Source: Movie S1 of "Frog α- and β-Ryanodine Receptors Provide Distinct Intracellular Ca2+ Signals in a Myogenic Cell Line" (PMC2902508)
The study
The authors use a virus to express frog ryanodine receptors (RyRs, calcium release channels of the sarcoplasmic reticulum), α-RyR, β-RyR or both, in myotubes of 1B5, a mouse-derived muscle cell line with no RyR of its own. They image intracellular calcium while stimulating the cells with caffeine or high potassium.

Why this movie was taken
It is part of the examination of calcium signals in space and time within myotubes expressing a single isoform. These myotubes were given α-RyR virus (about 80% of cells are transduced) and are stimulated with 10 mM caffeine, which is used to test RyR activity. The single greyscale panel should be fluo-4 fluorescence (brighter when calcium rises), recorded with a CCD camera and 10× objective at room temperature. Calcium was omitted from the bath. Images were captured every 900 ms; playback is 5 times real time. The moment caffeine is added is not stated, and no clock or scale bar is seen in the frames checked.

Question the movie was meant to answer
Does calcium change in these myotubes when caffeine is applied, and if so, when and where within each cell?

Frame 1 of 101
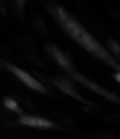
These are 1B5 myotubes, elongated muscle cells formed by fusion of myoblasts and lying roughly parallel. In muscle cells generally, SERCA pumps load calcium into the sarcoplasmic reticulum (SR) and keep the cytosol at around 100 nM, while RyRs are the gates that let the store empty. 1B5 cells have no RyR of their own, so the frog α-RyR delivered by virus should supply that gate in the roughly 80% of cells transduced. Caffeine makes RyRs more sensitive to activating calcium, so they can open at resting levels without a membrane signal. With no calcium in the bath, a rise in fluo-4 should come mainly from internal stores, and untransduced cells should stay silent.

The cells appear to be at rest, probably before caffeine acts: fluo-4 is dim along each myotube, with no bright focus or wavefront to suggest local release. The small rounded cell and the shorter myotubes are somewhat brighter than the long ones, but fluo-4 is a single-wavelength dye, so cell thickness and dye loading could explain this as well as higher resting calcium. The faint mottling within the myotubes may likewise reflect organelles or uneven dye. One frame cannot tell which cells carry α-RyR; their response to caffeine should help.

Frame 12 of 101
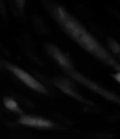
The myotubes stay at rest: over roughly 10 s, if each movie frame is one 900 ms capture, no cell shows a lasting rise in fluo-4, a local flash or a travelling front. Calcium leak from the SR and reuptake by SERCA are therefore probably in balance, and any α-RyRs present are not releasing enough calcium to detect. Brief, very local events such as sparks could still be missed at this frame rate and magnification. The likeliest reason for the quiet is that caffeine has not yet reached the cells, though a delay before release cannot be excluded.

The rounded cell and the short myotubes keep their higher brightness, and the mottling stays in place. This makes a passing calcium transient unlikely as the cause, but it does not separate dye loading or thickness from a steady difference in resting calcium. The interval gives each cell a stable baseline for judging its later response.

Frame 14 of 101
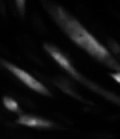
Calcium is now leaving the SR in several myotubes at once, probably because caffeine has arrived and is opening α-RyRs. Fluo-4 climbs within about 1.8 s, and more steeply in the second half, in the wide long myotube, its narrower neighbour, the spindle-shaped and short myotubes, the rounded cell and two cells cut off by the field edge. Separate cells starting almost together fits a shared stimulus, and the calcium-free bath points to internal stores.

The rise is uneven inside cells. The wide myotube brightens first in one stretch of its length, then along its flanks, where fluo-4 reaches three to four times rest, while its far end gains less than a fifth. The neighbour rises in its thick part but hardly in its thin extension, which could be another cell. The short myotube roughly doubles in the half next to the rounded cell, with a focus at its centre, while its other half stays close to rest. These contrasts hold relative to each region's own resting signal, so thickness alone cannot make them. Release may begin where α-RyR or SR is densest, or where caffeine arrives first. No clear travelling front can be resolved yet.

The dim myotube beside the thin extension stays flat, so it may lack α-RyR or simply respond later.

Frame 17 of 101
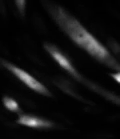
Release through α-RyR still outpaces calcium removal in the responding cells, but the net rise is slowing. Over about 2.7 s fluo-4 climbs further in the spindle-shaped and short myotubes, the rounded cell, and the thick part of the narrow myotube, with most of the gain early. The wide myotube reaches its plateau first, within about 2 s of this interval. As the SR empties, the driving force for release probably falls while SERCA uptake increases. Dye saturation is an unlikely cause of the slowing, because high potassium drives fluo-4 further above rest in these same cells (the paper's Movie S2).

The short myotube's central focus intensifies in place, and the half next to the rounded cell catches up with it at about three times rest. The other half rises late and little, so calcium is probably released mainly in one half and diffuses slowly into the other; that half could also be a separate, poorly responding cell. The wide myotube's far end levels off only about a third above rest, so it is a weak responder more than a late one. Its dark spot stays fixed, probably a vacuole or organelle that excludes dye.

The dim myotube is still flat, making lack of functional α-RyR more likely than a short delay, though an empty store or poor dye loading remains possible.

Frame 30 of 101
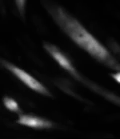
Calcium in the wide myotube and the thick part of the narrow one has reached a plateau, while elsewhere it still creeps up. Over about 12 s fluo-4 holds within about 2% in those two regions, but gains roughly 6 to 9% in the spindle-shaped myotube and the rounded cell, and 15 to 20% in the parts of the short myotube outside its focus. Caffeine probably keeps α-RyRs leaky, so calcium that SERCA returns to the SR escapes again. In a calcium-free bath this cannot last indefinitely, because calcium pumped out across the plasma membrane is not replaced.

Calcium also seems to spread slowly inside cells. The slack end of the narrow myotube and the less responsive half of the short one keep gaining while the first, strongest regions do not, as expected if calcium diffuses away from them. The evening-out is very incomplete: the wide myotube's far end stays about a third above rest, while its strongest stretch stays nearly four times above it. The short myotube's focus stays put, with no repeated waves or oscillations resolved.

The dim myotube still does not rise, so slow caffeine arrival is now an unlikely explanation.

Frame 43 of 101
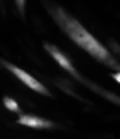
The responding myotubes hold their calcium plateau for about another 12 s, so release and removal must be nearly balanced roughly 26 s after onset. Fluo-4 barely changes in the spindle-shaped myotube and the thick part of the narrow one, and still creeps up by 2 to 4% in the rounded cell and the short myotube. It slips by a similar amount only in the strongest stretch of the wide myotube, where calcium may be diffusing away or being pumped out faster; bleaching should have dimmed every cell. A persistent signal suggests that caffeine is still present and α-RyRs have not all closed. Slow extrusion or calcium held by buffers, including the dye, could also prolong it.

The short myotube's focus stays fixed. Relative to rest, the focus and the half next to the rounded cell are now equally raised, about 3.5 times, while the other half is raised only about 1.6 times. The focus is therefore explained by a region that is thick or well loaded with dye lying inside the responding half, more than by ongoing release at one spot. Such a lasting difference along one cell suggests release remains regional, or that two cells overlap. No myotube visibly shortens despite the raised calcium, perhaps because its contractile apparatus is immature or the cell is firmly attached.

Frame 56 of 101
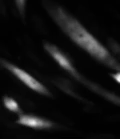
The responding myotubes are still holding raised cytosolic calcium roughly 38 s after onset. Over these 12 s fluo-4 is essentially unchanged in the spindle-shaped myotube and creeps up by about 3% in the rounded cell and by up to 5% in the less responsive half of the short one. It slips by 2 to 3%, close to the limit of what can be judged, in the wide myotube and the thick part of the narrow one.

Bleaching alone explains that difference poorly, because it should dim all the cells. Calcium removal may be slightly ahead of release in the two slipping cells and still slightly behind it in the others. Near-saturated dye is unlikely to hide a larger change, since high potassium raises fluo-4 further in these same cells (Movie S2).

No cell shows a second release or an oscillation. This fits α-RyRs kept open by caffeine, which would stop SERCA from refilling the SR enough for a new burst. The dim myotube remains unresponsive, and none of the cells visibly shortens.

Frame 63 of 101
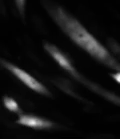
The responding myotubes still hold cytosolic calcium well above rest about 45 s after onset, but the plateau is beginning to give way. For the first 4 to 5 s of this interval fluo-4 is level in the rounded cell and nearly so in the wide and short myotubes, and slips slightly in the narrow and spindle-shaped ones. Over the last 2 s every responding cell loses about 1 to 3% together. There is as yet no abrupt drop that would mark α-RyRs closing together.

The shared timing of this last dip hints at a change in the bath, perhaps caffeine starting to leave, though so small a step could also be an illumination flicker. Bleaching fits poorly, since cells that held or gained brightness for most of the plateau now dip at the same moment. Before the dip, calcium extrusion into the calcium-free bath, with some SERCA uptake, probably slightly exceeded release in the slowly sagging cells. No new release, wave or shortening appears.

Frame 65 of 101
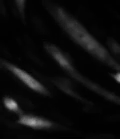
Calcium removal has abruptly overtaken release in the responding myotubes, probably because caffeine is washing out and α-RyRs are closing, letting SERCA pump calcium back into the SR. After about 45 s of plateau, fluo-4 falls within roughly 1.8 s in every responding cell. The wide myotube has already lost about 70% of its rise and the thick part of the narrow one about 65%, against just under half in the spindle-shaped and short myotubes and a third in the rounded cell. The slower cells probably clear calcium more slowly or lose caffeine later.

The near-simultaneous onset fits a shared change in the bath better than each store running out independently. Bleaching is too slow to explain it, and the dim myotube keeps its brightness, which argues against a lamp change. Clearance this fast also makes slow extrusion or buffering a poor explanation for the plateau; continued release was probably sustaining it.

The wide myotube dims along its whole length, with no clear retreating front. A rounded patch now stands out, but it was already brighter than its surroundings at rest and falls in step with them, so it probably marks thicker or dye-rich cytoplasm, or a nucleus, re-emerging as the brighter flanks fade. In heart cells nuclear calcium decays more slowly than cytosolic calcium [PMC6373492]; no such lag is seen here.

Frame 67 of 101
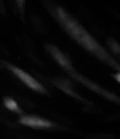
SERCA is probably clearing calcium across the responding myotubes with little opposing release, as expected if α-RyRs have closed. Over about 1.8 s, fluo-4 now falls strongly in the spindle-shaped and short myotubes and the rounded cell, which had lagged; they have lost 80 to 90% of their rise. The wide myotube and the thick part of the narrow one keep dimming, but by less, because they are back within 5% of completing their fall. The rounded cell stays about one frame behind the wide myotube, so the stagger is probably slower clearance or later caffeine washout there.

The short myotube loses its central focus, mostly within the first 0.9 s, leaving a more even signal. The focus and the half next to the rounded cell fall together, so the focus fades because the whole responding half returns to rest, with no sign of release persisting at one spot. The wide myotube's rounded patch dims in absolute terms but keeps its resting contrast with its surroundings, which favours thickness or dye over lagging calcium. The dim myotube stays unchanged.

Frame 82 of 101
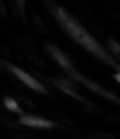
The responding myotubes finish clearing calcium and settle at a steady level, with SERCA uptake and SR leak probably back in balance. Over about 13.5 s, fluo-4 falls a little further in the rounded cell and the spindle-shaped and short myotubes, mostly in the first 4 to 5 s, then hardly changes. The wide myotube and the thick part of the narrow one, which fell first, lose very little more and are back at their starting level. A slowing tail is expected as SERCA works at lower calcium and buffers give up their bound ions.

The rounded cell settles about 17% above where it began, and the spindle-shaped and short myotubes about 5% above, so their resting calcium may be slightly higher than before, unless dye or focus changed a little. No cell rebounds, flashes or oscillates, so without caffeine any remaining α-RyR openings release too little calcium to detect. The brightness ranking is as before stimulation, so thickness, dye loading or resting calcium probably sets it. How much calcium returned to the SR rather than leaving the cell is unknown; a second caffeine pulse would test this. The dim myotube remains unchanged.

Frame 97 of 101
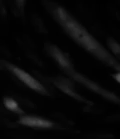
The myotubes stay at rest about 30 s after the fall in calcium began. Over these 13.5 s, fluo-4 holds steady in the wide, narrow, spindle-shaped and short myotubes and in the rounded cell, which stays slightly above its starting level, with no change beyond frame-to-frame flicker. SR leak and SERCA uptake are therefore probably balanced again, and α-RyRs show no detectable release without the presumed caffeine stimulus. Brief sparks would still escape this frame rate and magnification.

The short myotube's central focus does not return, as expected if it appears only when the half next to the rounded cell is active. The wide and narrow myotubes hold at their original brightness, which makes bleaching a poor explanation for the plateau's slow sag.

The response was thus a single, sustained calcium rise that reversed, spread through most of the spindle-shaped myotube but strongest in parts of the wide and short ones. The dim myotube never joined it. It stays flat to high potassium as well (Movie S2, the same field), so it probably lacks functional α-RyR, but an empty store or poor dye loading is not excluded.

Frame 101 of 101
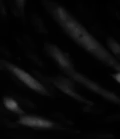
The myotubes remain at rest to the end of the movie: over the last 3.6 s fluo-4 changes by no more than frame-to-frame flicker in any cell, so SR leak and SERCA uptake probably stay balanced.

Over the whole recording, calcium rose once in most of the clearly visible cells, nearly together, held for about 45 s, then fell within seconds. Inside the wide and short myotubes the rise stayed uneven throughout, yet no wave was resolved and no oscillation followed. Myotubes given β-RyR and the same caffeine show repeated, travelling calcium rises at this same frame interval (Movie S3), so slow waves would probably have been seen here. This fits α-RyRs that open along much of a cell while caffeine is present and need no calcium entry. The caffeine timing is inferred, and the role of α-RyR rests on 1B5 cells having no RyR of their own, because this movie contains no virus-free control. These same cells also release calcium to high potassium (Movie S2), so their stores supported release in both recordings, but the order of the two and any refilling after this fall are not known.

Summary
SERCA normally loads calcium into the SR, and caffeine-sensitive α-RyRs, supplied by virus to these 1B5 cells, let it out. The myotubes rested for about 10 s (one movie frame per 900 ms capture). Between about 10 and 12 s, calcium rose in most of the clearly visible cells almost together, probably as caffeine opened α-RyRs. Fluo-4 reached about 2.5 to 3.7 times rest in the strongly responding regions, but only about 1.4 times at the wide myotube's far end and 1.7 times in one half of the short myotube. The steep rise slowed by 14 s, and calcium stayed high for about 45 s: slowly sagging in the wide and narrow myotubes, creeping up in the rounded and short cells. In the calcium-free bath, this suggests release from the SR roughly balanced by reuptake. After a slight shared dip, the balance tipped abruptly between about 56 and 58 s: fluo-4 fell in every responder, fastest in the wide myotube and slowest in the rounded cell, and most of the fall was over within 4 s. Caffeine washout, α-RyR closure and SERCA uptake are the likely causes. The cells then rested until 90 s, most near their starting level and the rounded cell about 16% above it, with no wave, oscillation or visible shortening.

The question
The movie answers it partly. Calcium clearly changed: fluo-4 rose once in most clearly visible myotubes at about 10–12 s (frames 12–14), stayed high (frames 17–63), and fell at about 56–60 s (frames 63–67). Within cells the rise was sustained but uneven: nearly uniform in the spindle-shaped myotube, strongest along one stretch of the wide one, and confined mainly to one half of the short one. The near part of the narrow myotube's thin extension barely responded, its distal part roughly doubled, and at least one dim myotube did not rise. The link to caffeine is inferred, because its timing is unmarked, and the link to α-RyR lacks a virus-free control here. At 900 ms and 10×, sparks or a fast wave could be missed, but slower waves like those of β-RyR myotubes (Movie S3) would probably show.

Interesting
1. Only part of the short myotube and part of the wide one respond strongly, and the difference lasts the whole 45 s (frames 14, 17, 60). High potassium raises calcium in the same regions of the same cells (Movie S2), so uneven caffeine arrival is unlikely; local α-RyR or SR density, or overlapping cells, could explain it. The short myotube's bright focus is where a bright-at-rest region lies in the responding half. I am confident of the pattern, unsure of its cause. α-RyR and membrane labels with confocal imaging would test it.

2. The dim myotube and the faintest cells stay flat within a level that stray light from neighbours can explain, and the dim one is also flat to high potassium (Movie S2). They probably lack α-RyR, as expected for about a fifth of cells. Confidence is moderate; an α-RyR stain, and an ionophore to check the dye, would help.

3. Calcium stays high for about 45 s without external calcium, suggesting repeated cycling through the SR. High potassium drives fluo-4 higher in the same cells, so dye saturation is unlikely to create the plateau. I am confident of the duration, moderately of the cause. An SR calcium sensor and SERCA block during the plateau would test it.

